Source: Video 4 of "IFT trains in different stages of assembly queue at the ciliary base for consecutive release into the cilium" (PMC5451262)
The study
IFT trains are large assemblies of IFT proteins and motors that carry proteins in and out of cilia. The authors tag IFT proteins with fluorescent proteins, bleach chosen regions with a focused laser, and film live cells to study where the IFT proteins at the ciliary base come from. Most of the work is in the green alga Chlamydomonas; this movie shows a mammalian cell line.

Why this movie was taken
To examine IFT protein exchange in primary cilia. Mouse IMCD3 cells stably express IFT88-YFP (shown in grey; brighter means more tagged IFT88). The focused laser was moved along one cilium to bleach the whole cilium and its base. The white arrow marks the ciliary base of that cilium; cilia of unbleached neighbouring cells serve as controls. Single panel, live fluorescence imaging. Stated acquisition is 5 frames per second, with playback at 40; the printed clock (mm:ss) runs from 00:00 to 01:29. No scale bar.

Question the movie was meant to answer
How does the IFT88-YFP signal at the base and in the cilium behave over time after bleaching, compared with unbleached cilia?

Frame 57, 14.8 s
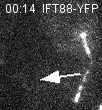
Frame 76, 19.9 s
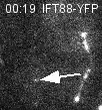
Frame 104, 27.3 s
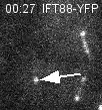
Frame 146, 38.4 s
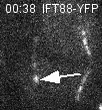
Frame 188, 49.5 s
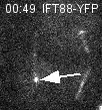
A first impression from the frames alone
Faint IFT88 signal bridges the two 'control' cilia: tip-to-tip contact, or one long arched cilium. Seen: the thin ends of the two controls point at each other and lie on one smooth arc. With the glare gone, a faint curved line of IFT88 spans the gap at 14.8 and 15.1 s. It is there again at about 19.9, 22.8 (weak beads in the gap) and 27.8 s, and nearly closes at 63.6 s. The notes treat these as two separate cilia. Inference A: two neighbouring cilia touch or adhere at their tips. Established: long-lasting cilium-cilium contacts have been described in cultured renal epithelial cells. Inference B: this is one long cilium whose middle arches out of the focal plane. The lower 'basal pool' would then be a tip pool, or the upper one would be. The lower pool loses its compact spot after about 28 s, while the upper control and the bleached cilium keep persistent basal spots, so the lower end is the weaker candidate for a base. Either reading matters: the controls may not be independent, and directions assigned in the lower control may be reversed.

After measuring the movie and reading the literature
Two unbleached control cilia meet tip to tip
In one movie, a faint line between the two unbleached control cilia is real, and transport along the two arms runs in mirror-image directions, so these are very probably two cilia whose tips lie together, not one long arched cilium; whether they touch is untested.

The movie follows IFT88 returning to one bleached cilium, with two unbleached neighbours as controls. The first reader saw a faint line joining the thin ends of the controls and offered two readings: two cilia touching at their tips, or one long cilium arching out of focus.

What cannot be settled comes first. This is one pair in one movie, in one focal plane. Whether the tips touch is untested.

The line itself is real. Averaged frames show a smooth arc with dim IFT88 signal through the gap. It averages 13 grey levels over frames 57-146, while ten sideways-shifted copies of the path give -2.4 to +0.7. At its dimmest point it is marginal between frames 110 and 241. Blur is ruled out by the sharp free end.

The two readings predict different transport. One cilium keeps one direction through both arms; two cilia meeting at their tips are mirror images. The bleached cilium, whose base is marked, gives the key: fast motion leaves the base after the bleach (11 of 11 time blocks), and slow motion approaches it before the bleach (4 of 4 blocks). In the upper control, slow motion runs to its outer spot (12 of 13 blocks) and fast motion to the gap (10 of 13). In the lower control, slow motion runs to its own outer end (12 of 13) and fast motion to the gap (10 of 13). The slow bias of the lower arm persists after frame 165 (8 of 8), so it is not one bright clump. This makes two cilia about 88% likely and leaves the worry about reversed directions in the lower control unsupported.

Several measurements go the other way. The bleached cilium shows no slow base-ward bias after the bleach, so that half of the key is short. Fast motion in the lower arm is weak and not significant after frame 165. Before the bleach fast motion is undetectable, and the upper slow bias includes zero. The lower spot fades. Single-line searches in the lower arm were ambiguous.

Crossing of trains between the cilia is not supported. Candidates barely exceeded shuffled data, in both directions, just after the bleach. Planted bright crossings were found in 60 of 60 trials, but dim ones would be missed.

The paper does not mention this, although Figure 4A shows the facing ends. Ott and colleagues described arcs of two adhering cilia in MDCK cells and reported no contacts in IMCD-3. What is left as new is one IMCD3 pair with apposed tips. A z-stack with a basal-body marker would settle contact.

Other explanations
1. One long cilium arching out of focus (Inference B): about 9%. For: smooth arc, real bridge, fading lower spot. Against: opposite direction signs in the two arms. The gap itself has no net direction (slow -0.002, CI -0.033 to 0.027; fast -0.011, CI -0.036 to 0.005), but it is dim.
2. Blur, background or display artefact as the bridge: about 3%. Against: sideways null near zero, sharp free end, recurrence across epochs.
3. Within the 88% for two cilia: true contact about 45%, tips passing at different depths about 55%. Nothing here separates them.
4. Trains crossing the gap: below 5%. Candidate crossings beat the shuffled 95% limit at 3 of 6 speeds (2.17 against 2.11; 2.69 against 1.95; 2.19 against 2.17), in both directions, all at frames 63-74, with no correction for several speeds. Sensitivity: planted crossings of 30 grey levels were found 60 of 60, of 20 in 53 of 60, of 15 in 33 of 60, of 10 in 10 of 60; one real upper-arm train measured 36-97. So repeated full-brightness crossings are disfavoured, but dim or defocused ones would be missed.

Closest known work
Nearest: PMC3541541 (Ott et al. 2012; passages opened). MDCK cilia from neighbouring cells join 'to form a continuous arc', contacts last hours, 13% of cilia make contact, and fluorescent Smo is not shared across. They explicitly weigh one bent cilium against two adhering. Same: arc of two cilia in filter-grown kidney cells. Differs: they state IMCD-3 cells did not form contacts, and they used z-stacks and two colours, not train direction. Left as new: one IMCD3 pair with apposed tips, judged by opposed IFT directions.
PMC3541542 (commentary; opened): summarises the same finding.
PMC13732483 (passages opened): lists interciliary contacts in photoreceptors, cholangiocytes, MDCK and beta cells; IMCD3 not named in the passages read.
PMC4171540 (passages opened): IMCD-3 IFT about 0.45 µm/s both ways; the slower base-ward motion here differs, which weakens any direction call from speed alone and is why direction was calibrated within the movie.

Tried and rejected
Cross-gap intensity correlation: its positive control inside the upper arm failed, so it counts for nothing. First direction and line tests included two white frames; redone without them. Line searches in the lower arm: slow motion not significant in a check (4.45 against 5.32); in a check slow motion exceeded the limit in both directions (6.14 toward the lower end, 5.53 toward the gap, limit 5.37), so single lines do not settle direction; block-resampled asymmetry was used instead. A check ended in a script error; the missing parts were rerun in checks. Drift as the cause of slow lower-arm motion: the lower end shifts only a few pixels over the movie, toward the gap, opposite to the motion. One bright clump as the cause: excluded by the frames after 165.

